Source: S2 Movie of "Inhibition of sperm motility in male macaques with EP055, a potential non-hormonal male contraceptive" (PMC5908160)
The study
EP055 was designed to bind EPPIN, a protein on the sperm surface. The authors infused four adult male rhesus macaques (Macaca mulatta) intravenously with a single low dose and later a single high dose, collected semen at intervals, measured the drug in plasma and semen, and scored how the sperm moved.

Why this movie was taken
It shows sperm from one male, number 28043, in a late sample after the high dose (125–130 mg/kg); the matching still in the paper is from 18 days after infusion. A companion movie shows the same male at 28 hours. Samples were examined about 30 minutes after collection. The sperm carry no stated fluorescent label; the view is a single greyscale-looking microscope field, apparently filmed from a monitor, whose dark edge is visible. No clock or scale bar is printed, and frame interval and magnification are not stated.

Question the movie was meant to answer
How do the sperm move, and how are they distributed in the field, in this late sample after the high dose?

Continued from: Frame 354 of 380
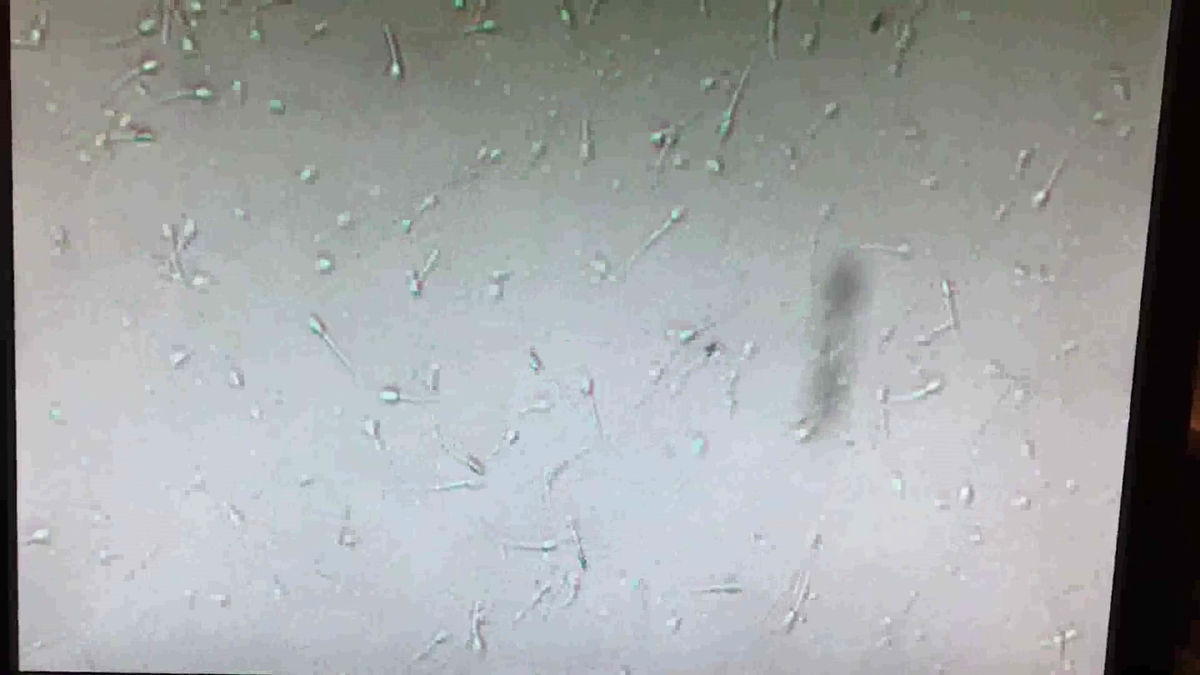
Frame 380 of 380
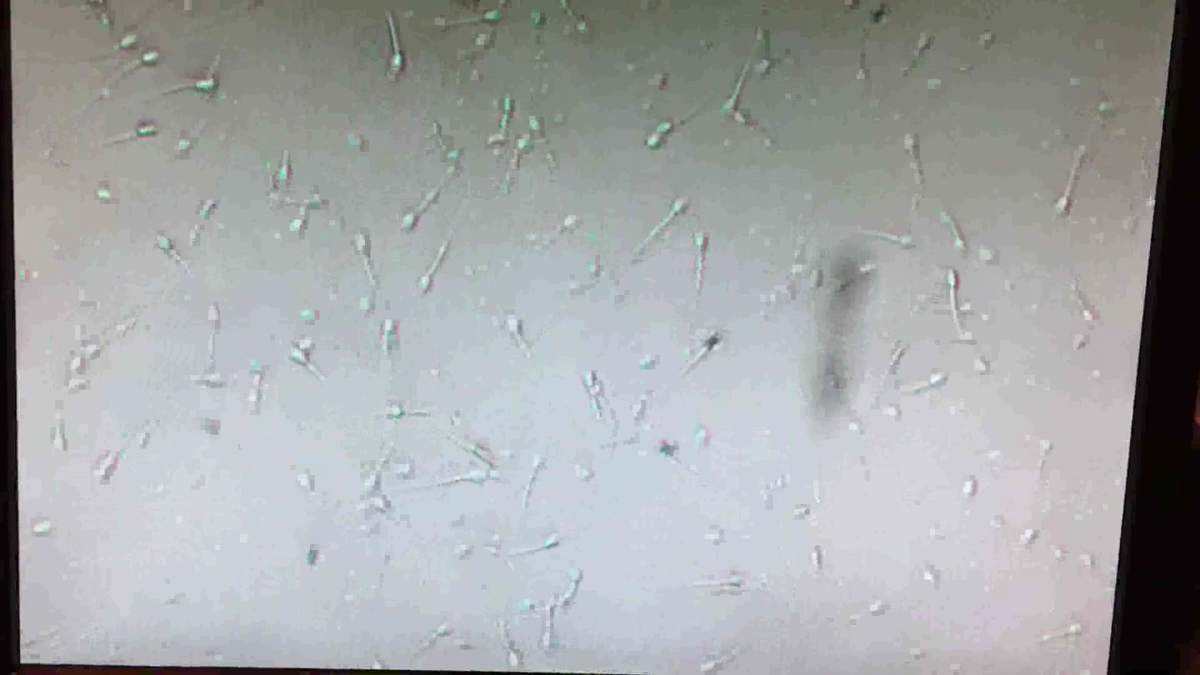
The sperm end the movie as they began: active swimmers passing among anchored cells. Both gatherings left open last time have dispersed. The crowd around the dark-headed cell right of centre clears, leaving it alone in place, and the group around the upright sperm is gone, while that sperm itself probably stays, swaying sideways by about a head length. The dark head at the upper left brightens where it stands as its neighbours stay bright, so whatever turned it was reversible.

Some apparently anchored cells are not fixed. Left of centre, a sperm stays put at first, then slides sideways and slightly backward by about two head lengths. A sperm near the right edge creeps the opposite way by about a head length, its tail steepening slightly, while other anchored cells hold still. Weak beating against a loose attachment, or nudges from passing cells, could explain this.

As compression refreshes, abundant sperm reappear, mostly single and pointing in many directions. EP055 is therefore not imposing population-wide arrest or durable clumping here, and dynein is probably still powered in many cells. Small new groups remain untested, the still fraction is unexplained, and judging recovery needs comparison with baseline and earlier samples.

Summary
Each sperm carries DNA in its head and swims by a flagellum, in which ATP-powered dynein slides microtubules. In human semen, semenogelin bound to surface EPPIN restrains this beat until proteolysis releases it; EP055 was designed to impose similar restraint. Real times are unknown, so I use frame numbers.

At frame 1 roughly 120 sperm are in view, mostly single and variously oriented. By frame 11 a head-to-tail line has dispersed around one anchored head, and its lead sperm has advanced one and a half to two head lengths per fresh picture. Through the rest of the movie swimmers replace one another around cells that stay put; head-first advance is clear again near frame 125. Most crowds and crossings open soon after forming, so passing encounters explain them better than firm adhesion. Two sperm near the top share one spot for much of the movie at varying spacing, probably as separately held neighbours. About twenty individuals hold their places from frame 1 to 380, probably stuck to glass, immotile or dead, and several of these still swing or tilt. The movie ends with the same mixture.

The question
Most sperm in this late sample swim, and they are spread widely and mostly singly, without a large lasting clump (frames 1, 253, 380). Only about one in six heads or similar bodies is still in place twenty frames later, and the same twenty or so sperm supply most of these. In the companion movie of the same male at 28 hours, the sperm are gathered in dense clumps and the same measure finds about nine in ten in place. EP055 is therefore not arresting or clumping the population here, which fits a restraint that has lifted as the drug cleared.

The movie does not give percent motility, true speed or progressiveness, because compression hides moving cells and paths are short. These are single fields from one male, and neither movie is a pre-treatment baseline, so recovery to normal is not shown. The cause of stillness in the remaining cells is unresolved.

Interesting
1. A dark-headed sperm right of centre keeps its head in place while its tail swings repeatedly, from about 10 to 80 degrees below level (nearly level near frames 30 and 224–241, steep near 83, 276 and 369). Two other anchored cells vary by only about five degrees. Each swing takes tens of frames, so it is a pivot, not the beat. Human sperm tethered by the head turn this way when the beat is asymmetric (PMC5680276), so this cell is probably attached and alive. I am fairly confident of the swing, less of its drive, since passing cells could push it; high-speed imaging with a viability dye would test this.

2. One anchored sperm at the upper left is bright-headed to about frame 160, dark to 245, bright from 248, mostly dark near 315–354 and brighter by 373, while its two neighbours stay bright. Its head is darker when its tail lies flatter, so the head probably rolls or tilts as the cell turns. In mouse sperm, rolling at a tether also reverses the direction of spin (PMC4354980). A central sperm likewise tips to a dark blur and lies flat again (frames 125–183). Confidence is moderate because a directional contrast or a focus change could also alter brightness; imaging at several focal depths would decide.

3. A few sperm slide sideways or backward (frames 197, 380), and one upright cell slides one way and then back (frames 331–358), beside still neighbours. Loose attachment, weak beating or nudging could cause this; the reversal argues against a steady current. I am fairly sure of the displacement, not its cause. Tracer beads would reveal local flow, and dead sperm would show passive movement; calcium and pH dyes, across drug doses, could test for residual EP055 action.

